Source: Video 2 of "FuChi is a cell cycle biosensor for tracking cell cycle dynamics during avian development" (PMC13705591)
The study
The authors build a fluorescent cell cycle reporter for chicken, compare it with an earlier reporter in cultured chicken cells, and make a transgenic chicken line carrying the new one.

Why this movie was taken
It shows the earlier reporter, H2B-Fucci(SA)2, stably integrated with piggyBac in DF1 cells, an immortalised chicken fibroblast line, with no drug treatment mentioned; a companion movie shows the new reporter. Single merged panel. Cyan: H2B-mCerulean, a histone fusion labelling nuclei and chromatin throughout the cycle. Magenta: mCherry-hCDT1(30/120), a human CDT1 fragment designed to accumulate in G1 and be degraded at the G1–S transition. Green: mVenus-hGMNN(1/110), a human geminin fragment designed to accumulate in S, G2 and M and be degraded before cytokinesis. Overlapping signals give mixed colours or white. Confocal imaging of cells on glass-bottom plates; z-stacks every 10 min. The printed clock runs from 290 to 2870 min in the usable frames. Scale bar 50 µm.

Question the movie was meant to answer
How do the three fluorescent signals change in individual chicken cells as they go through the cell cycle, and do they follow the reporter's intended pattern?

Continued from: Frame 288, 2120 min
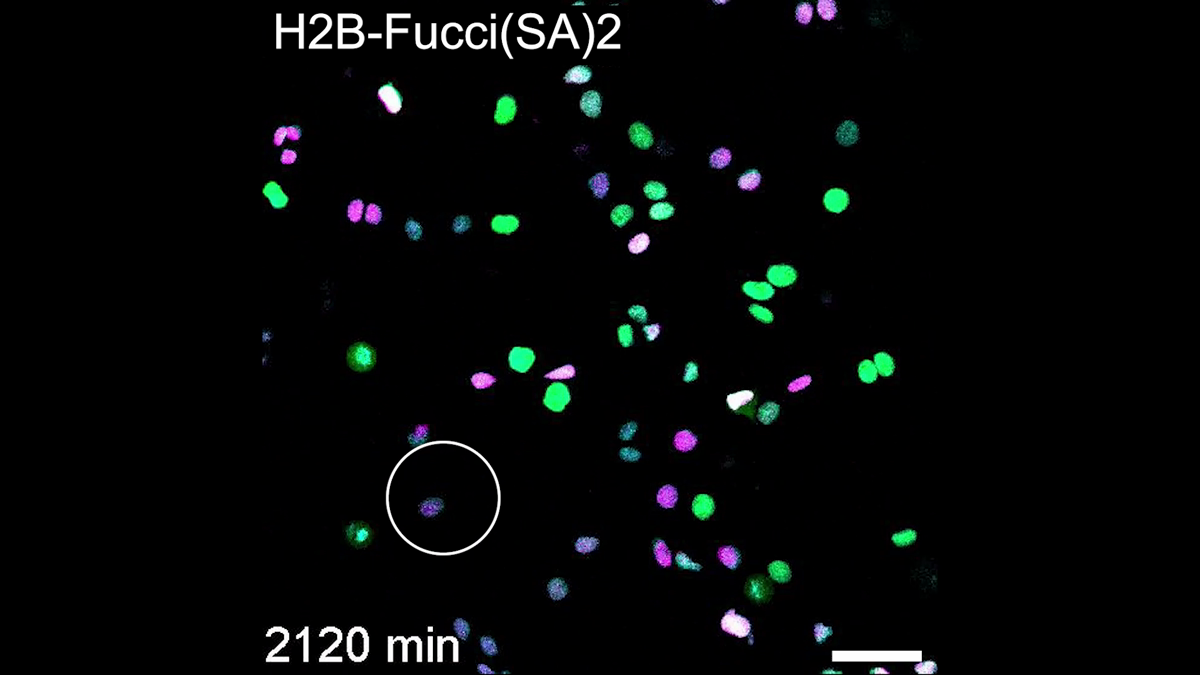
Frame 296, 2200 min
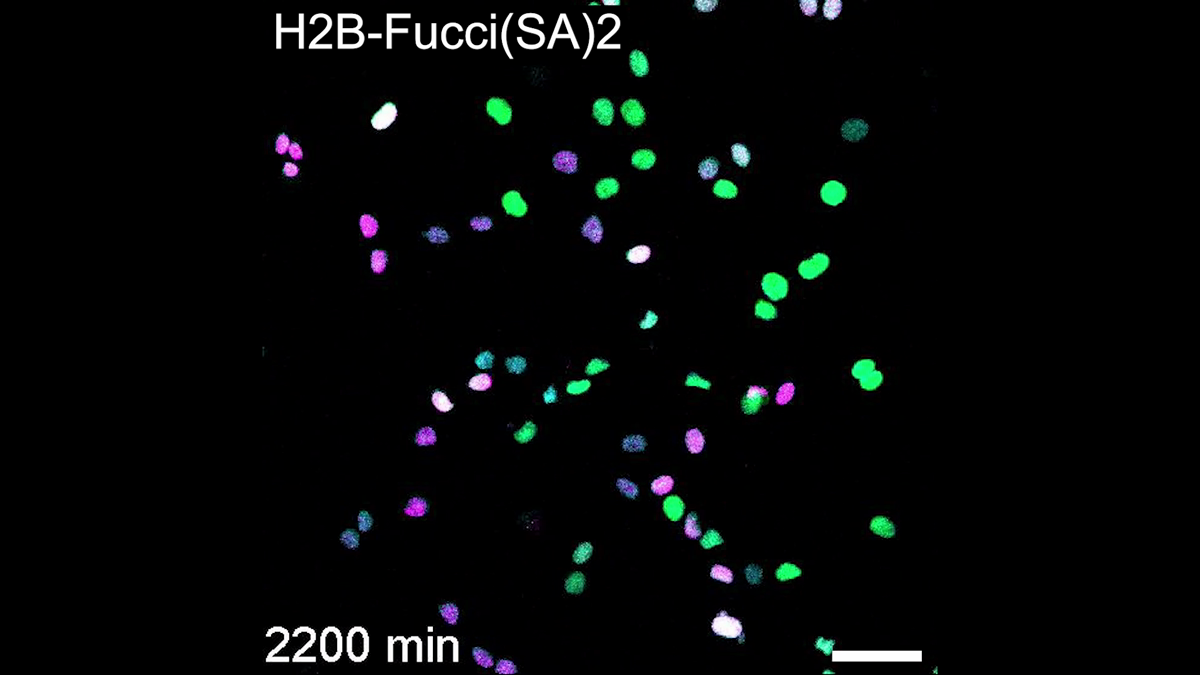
Anaphase and geminin loss coincide again, now in several cells. The two left-hand cells with geminin outside the nucleus at 2120 min each show two compact H2B masses by 2130, with geminin almost gone. One of the large centre-left pair gives the clearest timing: its nucleus is intact at 2120 min, its envelope is down by 2130, and it holds a metaphase plate in geminin-filled cytoplasm at 2150 and 2160. By 2170 it has two H2B-only daughters. Geminin thus survives roughly 30 minutes of early mitosis and is destroyed within about ten, as expected if the spindle checkpoint restrains APC/C until chromosomes align. The other member, probably its sister, starts mitosis about 40 minutes later.

Elsewhere, the upper-central nuclei finish becoming geminin-dominant. The lower-central pair gains geminin after only weak CDT1, and the CDT1-rich pair left of centre adds geminin, suggesting S entry. The remaining circled daughter and other recent H2B-only pairs build CDT1 in G1. The upper-left nucleus still holds both fragments.

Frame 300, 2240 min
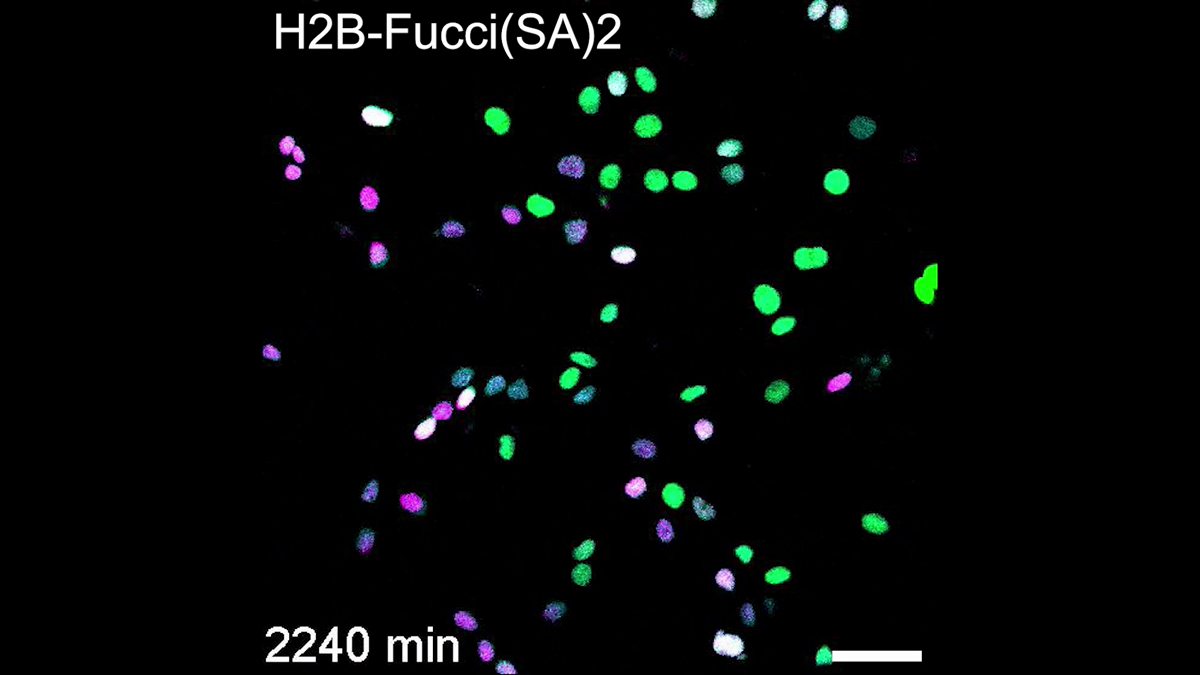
Another mitosis runs here, and it looks abnormal. At far right, two touching geminin-rich nuclei begin to leak geminin into one shared rim at 2210 min and become one rounded cell by 2220, with star-like chromatin in geminin-filled cytoplasm. Geminin is almost gone by 2240, leaving about three small, dim H2B masses rather than two daughters. The cell was therefore probably binucleate, like the pairs at 740 and 1750 min, and used extra spindle poles, though fragmentation or loss of focus could look similar. APC/C would still have destroyed geminin within about 20 minutes.

The second centre-left sister has also divided: four H2B-only nuclei lie there by 2210 min. Their geminin stays low, consistent with APC/C-Cdh1 activity. The lower-left H2B-only pair visibly gains CDT1 in G1.

The mixed pair right of upper centre and the top-right pair shift from CDT1 toward geminin, consistent with S entry. The upper-left nucleus remains strong in both. The double-positive nucleus near centre-right, already spilling geminin, has shrunk against a neighbouring geminin-rich nucleus; at 2230 min a small body carrying all three signals separates, and by 2240 it is gone. That cell probably died or detached, leaving its neighbour intact.

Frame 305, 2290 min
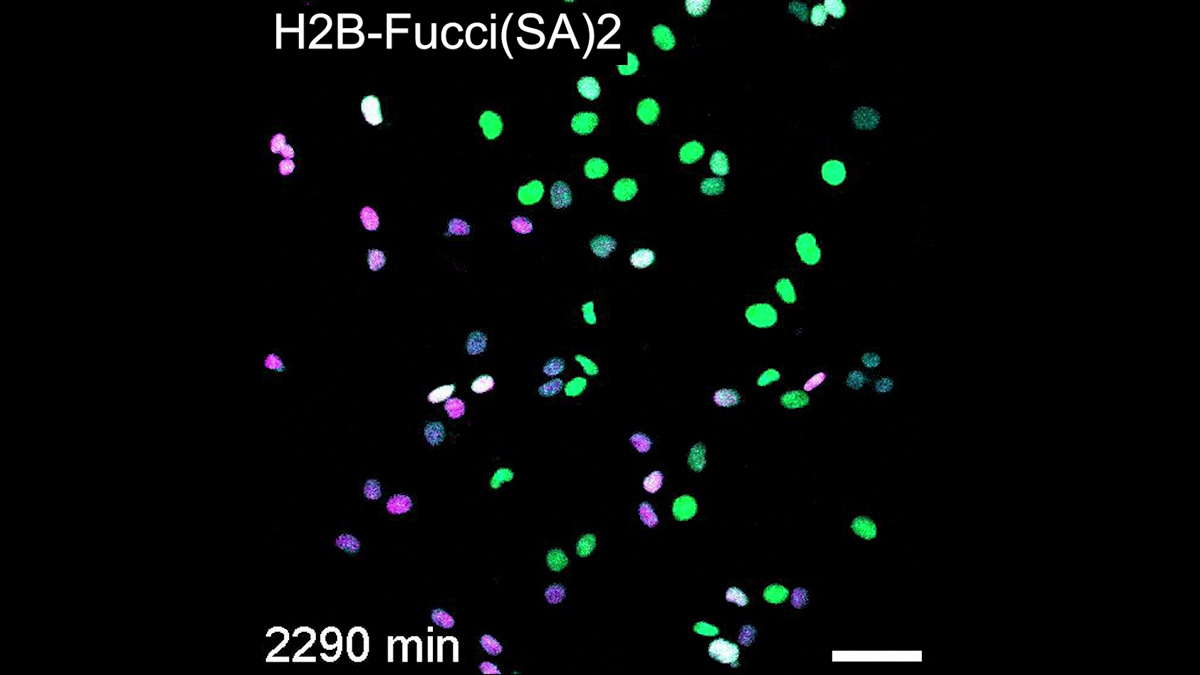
Cells mostly move through G1 and G1–S here, with no clear new mitosis. Several nuclei carrying both fragments shift further toward geminin: the two left of upper centre, the bright one below them, the top-right pair and the large lower-right nucleus all lose relative CDT1 signal. This fits SCF-Skp2 slowly clearing CDT1 while APC/C-Cdh1 stays off. The persistent upper-left nucleus also looks slightly more geminin-weighted, but it still holds both.

The abnormal division at far right now reads better. Its dim H2B masses expand into three separate, rounded nuclei by 2290 min with little geminin or CDT1, and a fainter fourth mass is visible at 2260–2280, so re-formed nuclei after a multipolar mitosis fit better than the fragmentation I considered. Whether they sit in separate cells or one is unclear. By comparison, three small CDT1-rich nuclei at upper left move together and begin to gain geminin together, perhaps as one multinucleate cell approaching S phase.

The four centre-left daughters disperse and begin to show faint CDT1, about 80–120 min after division; the small lower-right pair gains it too.

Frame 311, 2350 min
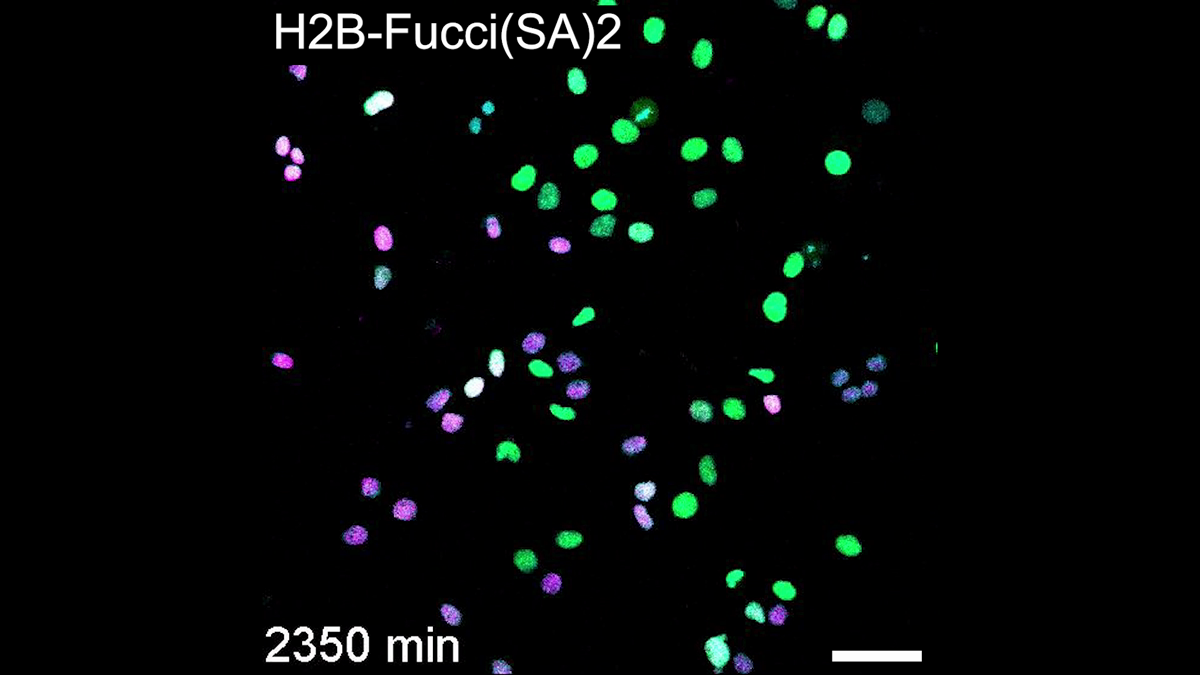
Three cells enter or complete mitosis, and the clearest gives another tight sequence. The large geminin-rich cell at upper left-centre has condensed chromatin in geminin-filled cytoplasm by 2310 min, still holds it at 2330, and is two H2B-only masses by 2340. Geminin again survives early mitosis and is destroyed within about ten minutes around anaphase, as expected for APC/C activation. An upper-central cell is about 20 minutes behind, with a metaphase-like plate at 2350. In a cell at right, which began with a bilobed nucleus, geminin fades around small, scattered H2B masses; this could be another multipolar division or partial loss of focus.

The far-right abnormal division has now yielded four clear nuclei. Because both parent nuclei entered mitosis inside one rounded cell, a tetrapolar mitosis of a binucleate cell is the likeliest explanation. All four gain CDT1, as do the centre-left daughters, consistent with G1.

Elsewhere, mixed nuclei near upper centre and centre-right become geminin-dominant as CDT1 clears. The upper-left nucleus still holds both.

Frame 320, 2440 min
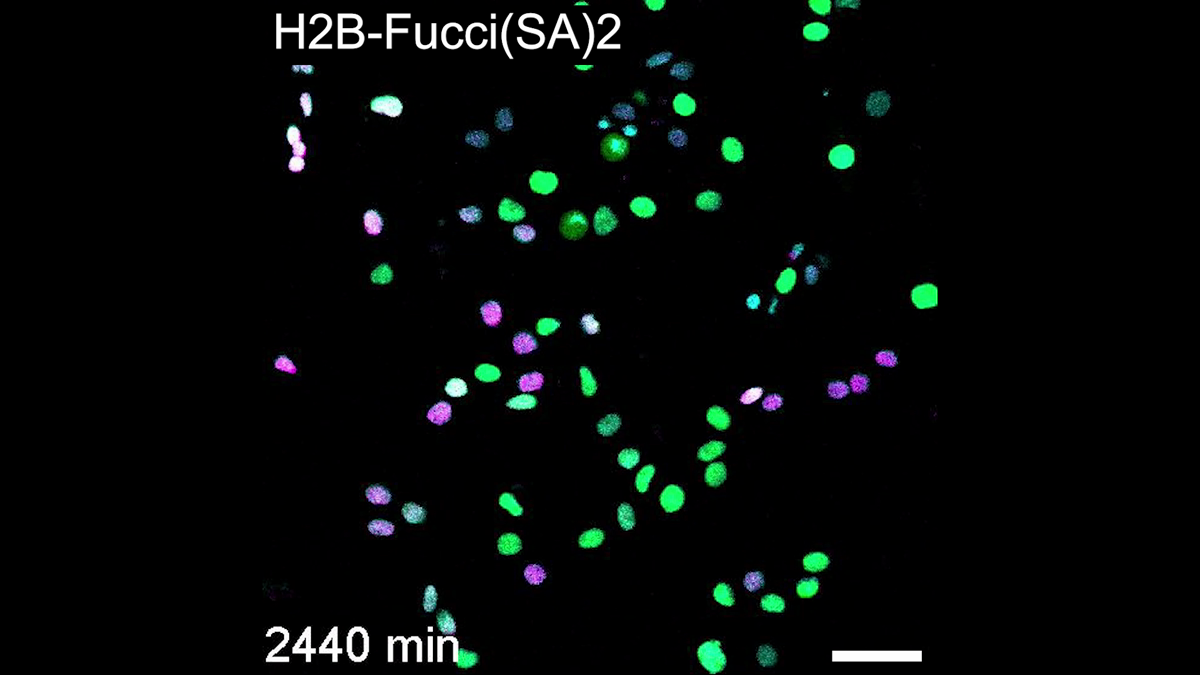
A burst of mitosis at the top and right sends several cells into G1, again with geminin lost around chromosome separation. The upper-central metaphase cell has two H2B-only masses by 2370 min. The large geminin-rich cell at right has an intact nucleus at 2380, condensed chromatin in geminin-filled cytoplasm at 2390 and a plate at 2410; its chromatin has split with little geminin left by 2430. Two other upper cells divide similarly, and two more are in early mitosis at 2440, consistent with APC/C activating separately in each cell.

S entry continues below centre, where three mixed nuclei become geminin-dominant within 90 minutes as CDT1 clears. The centre-left daughters instead strengthen CDT1.

One of the four far-right nuclei migrates away, so they probably do not share one cell. The scattered masses at right now resolve mainly into two unequal nuclei, weakening my multipolar reading. The persistent upper-left nucleus leans further toward geminin but still retains CDT1.

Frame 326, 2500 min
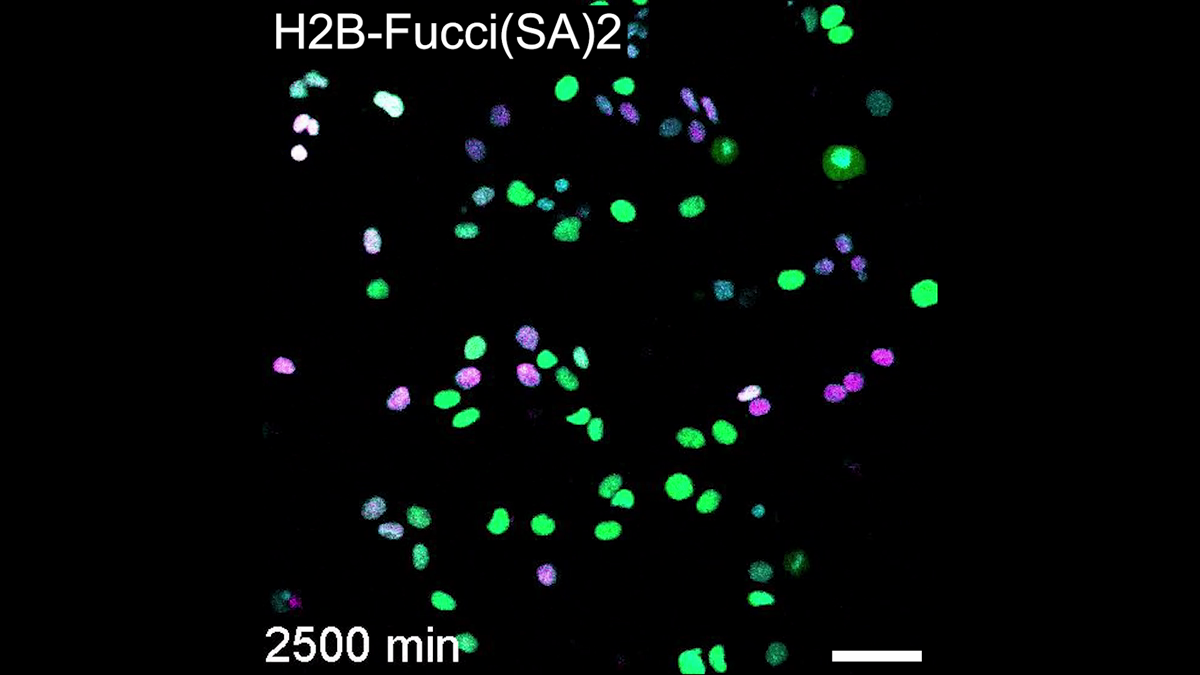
The mitotic burst continues, and two neighbouring upper-left-central cells pass through about 20 minutes apart. The first holds a metaphase-like plate in geminin-filled cytoplasm at 2450 and 2460 min, then separates its chromatin with little geminin left by 2470. The second has an intact nucleus at 2450, releases geminin by 2460, holds a plate at 2470 and 2480, and has two H2B-only masses by 2490. This again fits a checkpoint-restrained APC/C acting within one ten-minute step. Two more cells on the right, one of them very large, and one at lower right are in mitosis at 2500.

Upper daughters, divided mostly 1–2 hours ago, gain CDT1 in G1. A pale pair at upper left-centre and several left-hand mixed nuclei shift toward geminin, suggesting S entry. The centre-left daughters also look paler, perhaps their first geminin about five hours after division.

One CDT1-positive nucleus at right has a small H2B fragment beside it, possibly a micronucleus from missegregation. The persistent upper-left nucleus still holds both fragments.

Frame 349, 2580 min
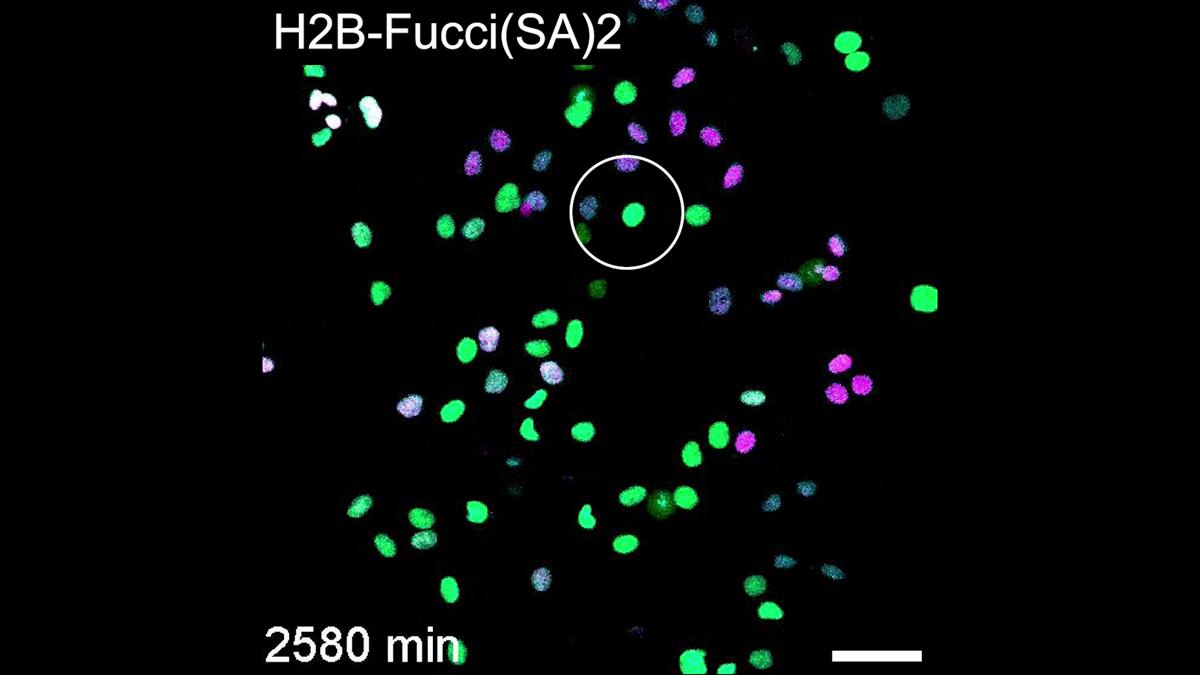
DF1 cells keep crossing G1–S while scattered cells divide. Among the centre-left daughters, one turns from CDT1-rich to geminin-dominant between 2550 and 2580 min, while the other three still hold both fragments. This supports the first geminin I suspected, with siblings switching separately. The pale lower-left pair, a left-hand nucleus and one of the touching right-hand nuclei also become geminin-dominant as SCF-Skp2 presumably clears CDT1; the latter's neighbour stays CDT1-rich. Upper daughters strengthen CDT1, consistent with G1.

In a lower-centre cell, geminin surrounds condensed chromatin at 2540 and 2550 min; two faint H2B-only masses, probably its daughters, lie nearby by 2580. The lower-right mitotic cell has likewise become an H2B-only pair by 2540. Three more cells, at top, right and below centre, have released geminin by 2580. The very large mitotic cell's daughters cannot be identified confidently.

The circled cell keeps geminin nuclear, consistent with S or G2. The persistent upper-left nucleus leans further toward geminin but still looks double-positive.

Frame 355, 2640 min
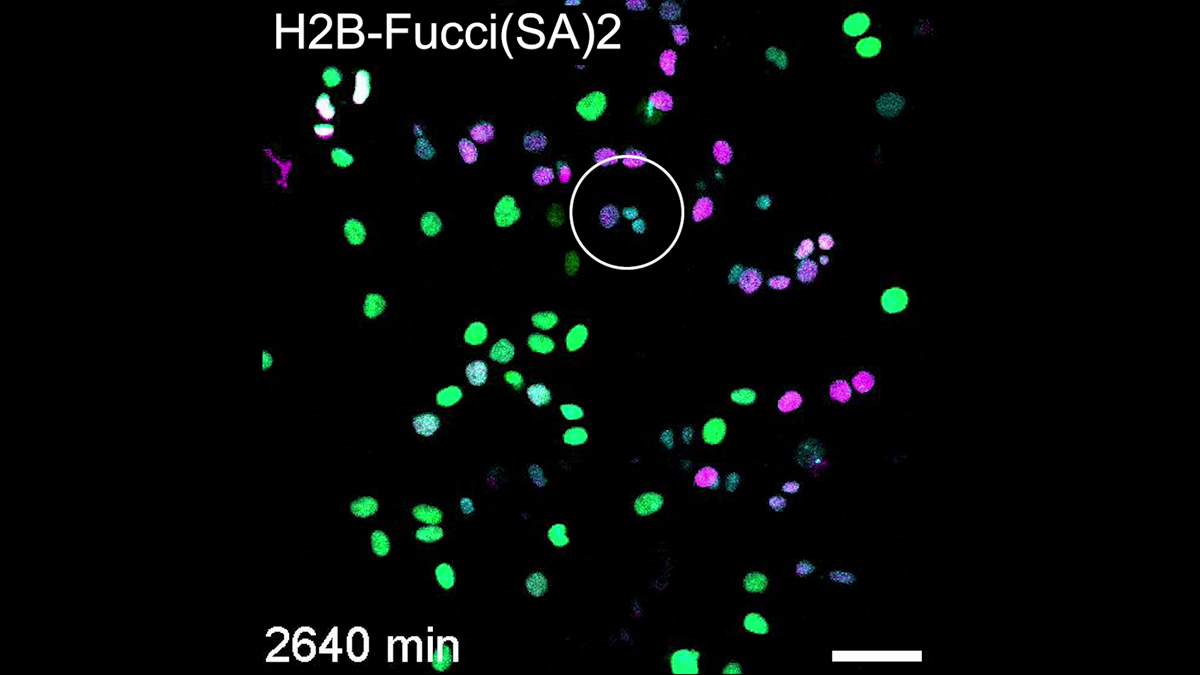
Several cells pass through mitosis, and the circled cell refines when destruction begins. Its geminin spreads around condensed chromatin by 2590 min and surrounds a metaphase plate at 2600. It is already dimmer at 2610, before two H2B-only masses resolve at 2620. APC/C action may therefore begin just before visible separation and take more than the single ten-minute step I described, although loss of focus could contribute to the dimming. Its right-hand neighbour follows about 30 minutes later, and two lower-centre cells become H2B-only nuclei by 2640. The top mitotic cell still holds geminin around its plate.

The three remaining double-positive centre-left daughters lose CDT1 relative to geminin, joining their sister in probable S phase. The far-right trio stays CDT1-rich about 400 minutes after division, consistent with longer G1. The lower-right H2B-only pairs begin building CDT1. The persistent upper-left nucleus still holds both fragments. A diffuse body with H2B specks newly arrived at lower right may be a dying, detached cell.

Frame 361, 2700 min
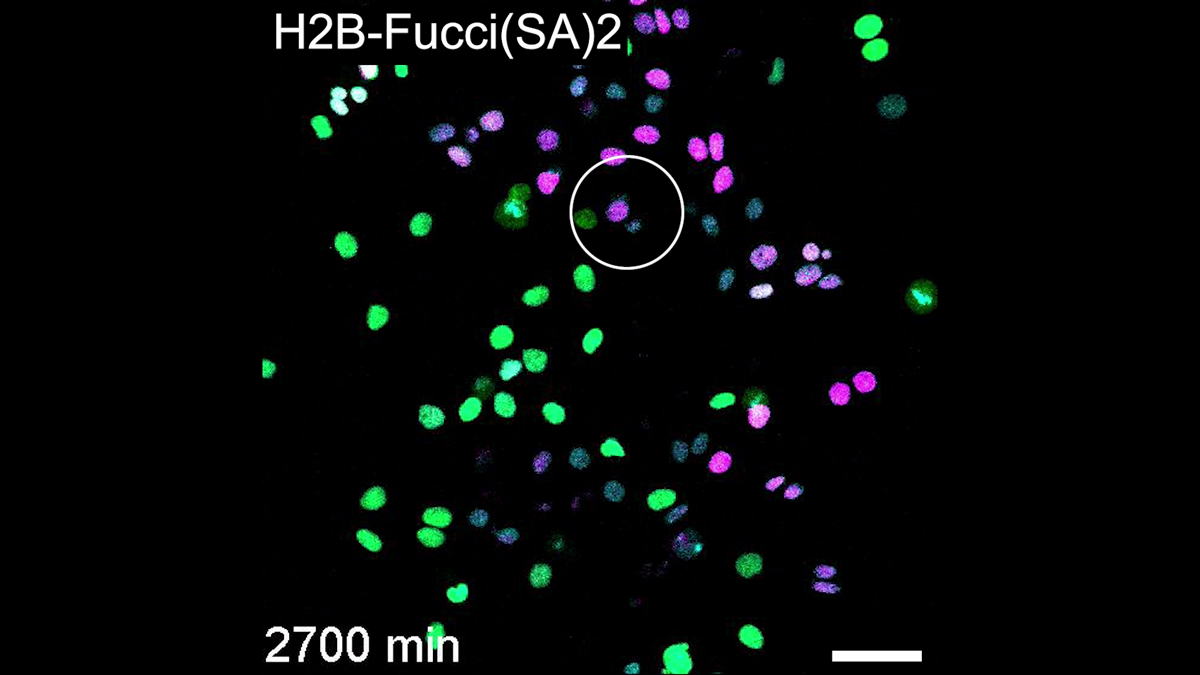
Four more DF1 cells have entered mitosis by 2700 min, and each lets geminin out of the nucleus before destroying it. The far-right cell has an intact nucleus at 2660 min and a metaphase-like plate in geminin-filled cytoplasm at 2690 and 2700, as expected while the spindle checkpoint restrains APC/C. The large lobed cell left of the circle breaks down its envelope only between 2690 and 2700. The right-of-centre cell has condensed chromatin by 2670 min, but a migrating CDT1-rich G1 nucleus now overlaps it, so its anaphase cannot be timed. The lower-centre cell loses most of its geminin by 2700, without clearly resolved daughters.

The top mitotic cell has yielded two H2B-only nuclei, and the lower-right pairs strengthen CDT1 in G1. The centre-left daughters become still more geminin-dominant, consistent with CDT1 clearance. At upper left, the three small nuclei that travel together shift from double-positive toward geminin in step, as expected if they share one cytoplasm. The much larger persistent nucleus passes beside them still rich in both fragments. The speckled body drifts without re-forming a nucleus, supporting a dying cell.

